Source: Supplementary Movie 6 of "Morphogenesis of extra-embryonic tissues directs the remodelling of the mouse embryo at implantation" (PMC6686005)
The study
The authors recover mouse embryos around the time of implantation, culture them outside the mother and film them, to study how the embryo changes shape. At this stage it has an epiblast, a primitive endoderm and an outer trophectoderm. The trophectoderm is called polar where it covers the epiblast and mural where it surrounds the cavity.

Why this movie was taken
It follows one untreated E4.5 embryo, with attention to the polar trophectoderm. The movie's description says E-cadherin-GFP, which marks cell-cell contacts; the legend of the related figure says Lifeact-GFP, which marks actin filaments, so the marker is not fully certain. The single signal is shown in magenta. Implanting embryos were imaged on a multiphoton microscope with a 25x water objective and 1 µm z-steps. One panel, 173 time points; the interval, the scale and whether frames are single planes or projections are not stated. No label marks the tissues or the embryo's orientation.

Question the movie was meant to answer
How do the shape, divisions and arrangement of polar trophectoderm cells behave over time, if they change at all?

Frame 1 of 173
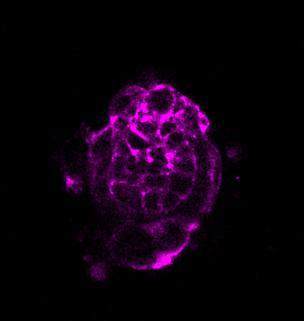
This mouse embryo is at implantation, when three tissues begin to build the egg cylinder. The pluripotent epiblast supplies FGF4, which, from other work, keeps the overlying polar trophectoderm dividing, while mural trophectoderm, away from that signal, stops dividing and becomes giant cells. Primitive endoderm lines the epiblast's cavity-facing side and lays down basement membrane. Polar trophectoderm starts as a thin, squamous epithelium, thickens, and later gives rise to extraembryonic ectoderm (PMC7816124). The movie asks whether its cells change shape, divide or rearrange on the way, with no perturbation applied. The marker outlines cells either through E-cadherin junctions or cortical actin, so bright borders mean adhesion or actin-rich cortex, and I can't yet say which.

The embryo already holds a compact, many-celled inner mass, probably epiblast, whose lower row of cells lies inside the same rounded contour as the rest. The dim, thin layer beneath that contour, edged by brighter signal where it faces the cavity, is probably primitive endoderm; thin mural trophectoderm encloses the cavity. The opposite cap is probably polar trophectoderm. Its cells bulge outward rather than lying uniformly flat, and one is large and round, perhaps preparing to divide, though a single frame cannot show that. Signal is strongest beneath this cap, where small cells crowd together, so the polar–epiblast boundary is hard to place.

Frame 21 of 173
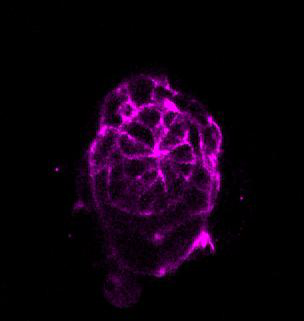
The epiblast is polarising into a rosette. Its scattered contacts first cluster into an uneven bright patch with short lines running from it; after mid-interval they form one persistent central focus, and wedge-shaped cells on several sides taper toward it. In other mouse embryos, basement membrane signals through integrins to orient epiblast cells, which then constrict their apical ends around a shared centre where the lumen later opens (PMC3991392). That probably applies here, since either adhesion or actin would concentrate at such a point. No lumen is visible yet. The whole section changes in a single step around mid-interval, probably a jump in the imaged plane, so the rosette was probably forming more gradually than it looks.

The bright arc above the rosette now separates epiblast from polar trophectoderm, a boundary I could not place at first. Polar cells remain bulky and domed, some about as tall as they are wide, rather than stretched thin. A small rounded cell with a bright edge appears low in the cap and lasts several time points. It could be mitotic, dying or newly in plane, and I can't trace a division. The cap's outlines shift repeatedly, but its lower crest after the jump cannot be read as a real height change.

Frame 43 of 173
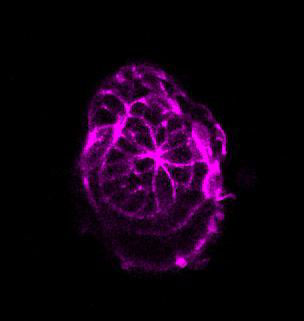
The epiblast is completing its rosette. The shared focus persists throughout and thickens, while long contacts now reach it from the endoderm-facing side as well, so wedge-shaped cells surround most of it. That persistence, in a section that changes smoothly, means focal drift did not create the focus. Probably each cell is concentrating adhesion and actomyosin at its apical tip; I still see no open lumen. Beneath the rosette, the thin layer between epiblast and cavity, faint at first, gains a smooth, continuous cavity-facing edge, fitting primitive endoderm organising into a sheet.

The polar trophectoderm remains a domed, multicellular cap and extends slightly higher. Cells at one shoulder become rounded and sharply outlined late in the interval, but I cannot follow one through division. Signal strengthens where the cap meets the epiblast's sides, probably through enriched contacts or cortical actin; whether this pulls the tissue inward is untested. One flank also brightens abruptly by the end, near a thin protrusion. That fits actin-rich motile cells, but does not settle the marker.

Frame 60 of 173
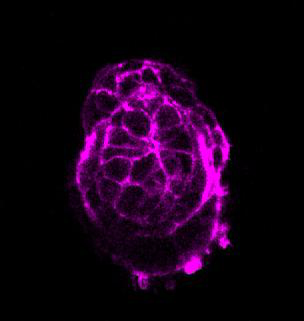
The epiblast is keeping its rosette while at least one of its cells probably divides. A cell touching the lower side of the rosette stays nearly circular with a sharp cortex for several time points; at the next-to-last time point two smaller round cells lie end to end in its place, which fits mitotic rounding followed by cleavage. Other rounded cells appear beside and above the focus later in the interval; in other polarised epithelia cells round for mitosis near the apical side, though cells cut nearer their wide ends would also look round. The shared focus draws out into a short line toward the polar side, gathers again, then thins by the end. Long contacts still taper into it, so the cells probably remain polarised as their apical meeting point is remodelled; no lumen is convincing.

The polar trophectoderm broadens at its shoulders without clearly thickening, and its cells become polygonal with sharp borders. Signal concentrates abruptly where the cap's centre meets the epiblast, perhaps from apical constriction or crowding, though it needs to persist. The bright flank has persisted as a continuous band beside the epiblast, while mural trophectoderm carries blunt outward protrusions, favouring an actin label without proving it.

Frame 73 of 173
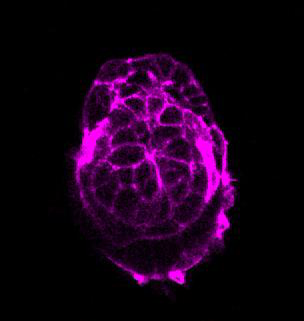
The polar trophectoderm is becoming a taller, more continuous cap. It rises modestly, its bulging shoulder smooths into the embryo's side, and one shoulder cell becomes clearly longer than wide from mid-interval onward. Smaller outlines crowd the opposite shoulder, which could reflect division or cells entering the plane. The signal concentration at the cap's centre breaks up and re-forms, so it does not yet support sustained apical constriction there.

Strong signal builds fairly quickly at the other flank and persists, so bands now lie on both sides where polar cells meet the epiblast's flanks. They may be a contractile or adhesive ring cut in section, though migrating endoderm or overlapping cells could also explain them.

The epiblast's apical focus now extends as a thick line toward the endoderm, probably a lengthening apical interface; I see no stable lumen. Rounded epiblast cells near the polar boundary give way to a row of smaller profiles, compatible with division, but I cannot link mothers to daughters.

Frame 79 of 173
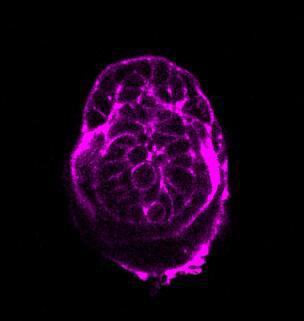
The epiblast is now dividing while it holds its rosette. One long cell whose tip meets the shared focus narrows at its waist, and by the next time point two smaller cells lie in its place along the same axis. A second cell, near the endoderm, rounds up and then widens sideways; at the last time point a bright plate stands in the middle of that width with a small circular cell beside it, which fits fresh cleavage. A third cell beside the focus is nearly circular with a sharp cortex and is probably rounding for mitosis, though its cleavage isn't shown. So several divisions fall close together in one section, as expected of a fast-growing epiblast. The focus stays compact at first, then breaks into several bright points and separates from the line running toward the endoderm. Dividing neighbours may be forcing these apical contacts to rearrange; small gaps between the points don't establish a lumen.

The polar trophectoderm gains no height, but its surface becomes a smooth, continuous bright edge, with some central cells taller than wide. Its boundary with the epiblast sharpens, and one flank indents where its band persists, consistent with local tension. Mural protrusions curl and ruffle between time points, further favouring actin.

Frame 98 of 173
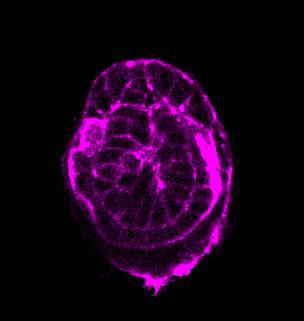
The polar trophectoderm is settling into a more orderly, columnar-looking epithelium without the dome rising. Late in the interval long contacts run from its smooth outer edge most of the way to a sharper, straighter epiblast boundary, though some central cells still look stacked. That mixture would fit the pseudostratified layer that polar trophectoderm becomes in other embryos (PMC7816124). Redistribution of cell volume into height could explain it, but I trace no division there. At the indented flank, the band resolves midway into a boxy cell outlined by strong cortical signal, and persists. That weakens my idea of a simple ring in section; a contractile or migrating cell is as likely.

The epiblast regathers its scattered focus, while a second focus persists toward the endoderm, with wedge-shaped cells tapering to each. The bright plate near the endoderm lasts several time points as a straight wall between two small cells, confirming that the lower round cell divided. The circular cell beside the focus disappears quickly, without a cleavage I can see. A small dark profile beside the main focus comes and goes, so I don't call it a lumen. Primitive endoderm now shows cross-walls at the opposite flank.

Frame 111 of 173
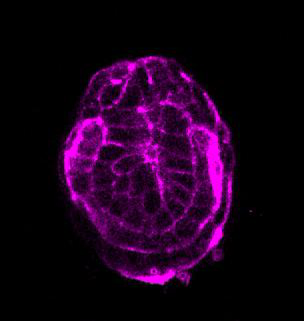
The polar trophectoderm may be starting to constrict its outer, apical surface. Its cells first span nearly the whole cap as tall columns; a bright focus builds at the surface and cells below narrow toward it, then it disperses as the smooth edge becomes lobed with a shallow dip, and it re-forms by the end with contacts splaying inward. Actomyosin shrinking the apices would wedge cells and favour inward folding, but a small rounded profile beside the dip late on could instead reflect mitosis or extrusion, and the focus has not yet lasted. The epiblast boundary breaks up, with small rings that appear midway and vanish, possibly dying-cell fragments, so columnar order is not stably kept.

The epiblast now forms two facing rows of elongated cells along a midline running from polar boundary toward endoderm, so the rosette is probably lengthening its apical interface. A small gap ringed by signal appears at its centre late, a possible incipient lumen.

Both flank bands now look like the outer edges of cells lining the epiblast, so I favour endoderm with actin-rich apical cortex over my earlier contractile ring.

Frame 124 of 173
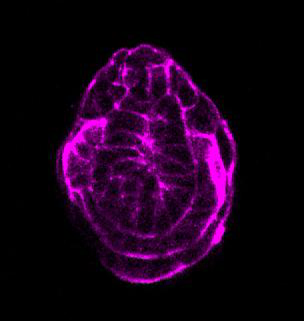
The polar trophectoderm concentrates contractility or adhesion at one point on its outer surface, then loses that point as the layer deepens. The surface focus strengthens early and persists for most of the interval, while contacts fan inward from it and cells taper toward it. That supports local apical constriction, probably by actomyosin, over flicker. Near the end it vanishes in one step, and an oval cell with a bright edge lies just beneath its site for a few time points, perhaps rounding for mitosis. The cap then stands taller and narrower, with polygonal and rounded cells replacing the fan. Because the cap's contacts change much more than the epiblast's at that step, cells there may have divided or rearranged, or the plane may have tilted through the cap; I see no lasting infolding or clear cleavage. A shoulder cell also becomes briefly circular early on, then fades.

The epiblast does not rise with the cap. Its boundary with the polar layer sinks slightly at the midline, so the extra depth belongs to the polar cells. Large polar cells sit against one epiblast shoulder. The epiblast keeps its two apical foci, but the small central gap does not persist, weakening my lumen reading. The flank cells end at sharp upper edges against polar trophectoderm, further supporting endoderm.

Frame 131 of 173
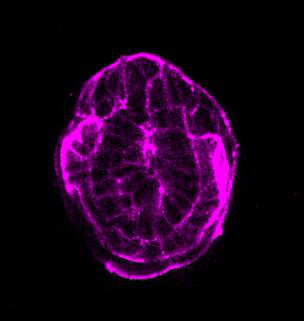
The polar trophectoderm is thickening toward the epiblast while its pointed crest relaxes. The crest sinks a little, but the boundary with the epiblast sinks about twice as far at the midline, so the layer is deeper at the end than at the start and the drop of the crest is not a loss of height. Its small bulging profiles merge early into a smooth outer edge, and signal strengthens along that edge, probably through actin or adhesion spread across the apices rather than gathered at one point. By the end several long contacts run inward from the surface. Cells may be elongating, or reinserting after local constriction or division; drift in the imaged plane could also restore columns, but the boundary moves gradually, which favours growth. I see no cleavage or infolding.

The epiblast loses tissue on its polar side: fewer cells now lie between the boundary and the main focus, which becomes a short line reaching toward the polar layer. A small gap notches that focus over the last few time points, so an incipient lumen is again possible but still tiny. The second focus persists, and the flank endoderm keeps its strong outer cortex.

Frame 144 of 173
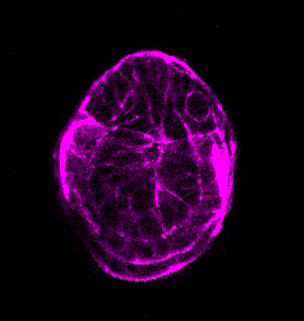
The polar trophectoderm is thickening inward and its boundary with the epiblast is flattening. The boundary falls at the shoulders as well as the midline, so an arch over the epiblast becomes a nearly straight line between the two endoderm flanks, while the cap's crest hardly moves. In other mouse embryos, a thick, dome-like polar layer straightens this interface as the epiblast turns from a rosette into a cup (PMC7816124). That probably applies here: the epiblast cells that lay between focus and boundary leave that site, and the main focus ends up on the polar boundary itself, with polar contacts slanting toward it. Polar pressure, added cells or epiblast cells withdrawing sideways could each do this; a tilted plane alone would not so readily bring the focus and boundary together.

Columnar order again proves unstable: a surface notch and small lobe form beside the centre, then smooth away in two abrupt steps confined to the cap, as small stacked profiles give way to slanting cells. A sharply circular cell persists at one shoulder over the last two time points, probably rounding for mitosis; I see no cleavage.

Beside its focus, the epiblast holds a small dark, ringed profile that flattens into a slit, then disappears: a collapsing pocket, a dividing or a dying cell, not a stable lumen. The line toward the endoderm persists.

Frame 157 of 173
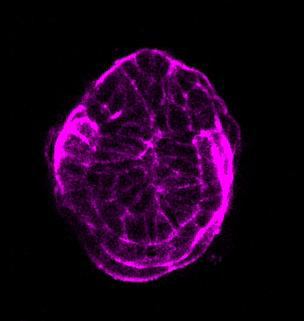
The polar trophectoderm has probably divided at one shoulder. The circular cell persists into mid-interval, shrinks slightly, then gives way quickly to several small profiles that soon become larger polygons. That sequence fits mitosis followed by daughters regaining volume, although more profiles appear than one division should yield, so cells entering the plane or a dying cell remain possible. Near the crest, a surface focus forms early and persists with contacts running inward; by the end a small wedge-shaped cell bulges beside it. The cap itself gains no clear height, so local apical tension is not yet folding the tissue.

The epiblast gathers its main focus into a star, opens a small ringed slit within it midway, then closes it again: another transient gap, not a stable lumen. Its endoderm-facing cells become a clearer fan tapering to the second focus, with a sharper basal edge.

The indented flank smooths as its endoderm band resolves into cells with strong cortices, so any inward tension there was not lasting.

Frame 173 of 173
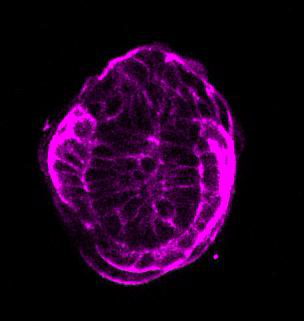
The polar trophectoderm is holding contractility or adhesion at its crest without folding inward. The surface focus persists through the whole interval and thickens into a wedge, while the neighbouring crest cell narrows. This supports local apical constriction, probably by actomyosin, more strongly than the earlier transient foci. Long polar contacts meet the epiblast's main focus midway, so the focus still lies on the polar boundary. Small stacked profiles fill one shoulder, then give way late to slanting, elongated cells; recent division, rearrangement or a pseudostratified layer cut obliquely could explain them, but I see no cleavage. A faint bulge outside that shoulder is probably a cell protrusion.

Beside its focus, the epiblast forms a ringed round profile that blurs once, then returns and lasts to the end, so the gap is less fleeting than I judged. It is somewhat smaller than the cells that rounded earlier, so it could be an incipient lumen, but a cell rounding for mitosis remains possible, especially with a second circular cell nearer the endoderm. The flank endoderm becomes a clearer row of tall cells with strong outer cortices.

Overall, the polar layer became about three times deeper at its centre, first as the dome grew and later mainly as its boundary moved inward and flattened, with repeated rearrangement but no lasting invagination.

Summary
At implantation, the epiblast, primitive endoderm and polar trophectoderm remodel together to begin the egg cylinder. In other work, epiblast FGF4 sustains polar proliferation, and basement membrane directs epiblast polarity. Here, the epiblast moved from scattered contacts (frame 1) to a rosette around one focus (by 21–43; the imaged plane jumped at 13–14), with several probable divisions (58–59, 73–79). It acquired a second focus toward the endoderm and rows of cells along a midline (98–111). The polar cap began as bulky cells, became polygonal (60), then columnar-looking under a smooth surface (98), while its central depth rose about threefold by the end. Until about 60 its crest rose as the epiblast grew; from 120 to 148 its inner boundary sank and flattened, and the epiblast's main focus came to lie on that boundary. This fits the rosette-to-cup change described elsewhere (PMC7816124). Surface foci formed transiently (103–105, 110–120) and again late (157–173), probably through actomyosin. Small gaps came and went; no lumen was certain. Endoderm became a clearer row of tall flank cells, while the cavity narrowed to a slit. Strong signal on free surfaces favours actin, without excluding E-cadherin.

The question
The movie answers partly. Polar trophectoderm cells do change shape: rounded or polygonal profiles (1, 60) give way to taller columns (98, 131) and slanting, elongated cells (173). The layer occupies about a sixth of the embryo's length at the start and two-fifths at the end, most of the late gain being inward. The cap was never uniformly thin at the start. Arrangement also changes, with stacked profiles repeatedly replaced by columns, as a pseudostratified layer might look in section, but I couldn't track neighbours exchanging places. Polar division is probable once, when a circular shoulder cell gave way to smaller profiles (143–152), but no polar cleavage was resolved and no rate can be given. The late crest focus supports local apical constriction, without lasting invagination; in other cultured embryos, excess trophectoderm tension blocks that step (PMC8826647), which may apply here. Plane changes and the unknown interval limit all answers; at the 5 minutes used in most companion movies, this one would span about 14 hours.

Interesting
First, the endoderm concentrates signal on its cavity-facing or outer cortex as it becomes a row of tall cells (98–173). This could mean apical polarisation and stiffening that help shape the epiblast. I am fairly sure of the enrichment, unsure of its role; staining for aPKC and phospho-myosin, then laser-cutting that cortex, would test it.

Second, the cavity shrinks to roughly a third of its first depth along the embryo's axis. The endoderm edge advances toward the mural wall while that wall itself moves slightly outward, so simple collapse of a leaking cavity is unlikely along this axis; tissue growth or a polar push fits better. I am confident of the narrowing in this section, not its cause. Whole-volume measurement, a fluid tracer, and ablating polar tension could separate these.

Third, the epiblast stops lengthening at the midline after about frame 60 and shortens slightly from 120 to 148, as the polar layer deepens and the cells between the focus and the boundary disappear from the section. Polar pressure or active withdrawal of those cells could open the rosette toward the trophectoderm. I am confident of the boundary shift, less so of the mechanism; tracking those cells in full volumes and relaxing only the polar layer would tell.

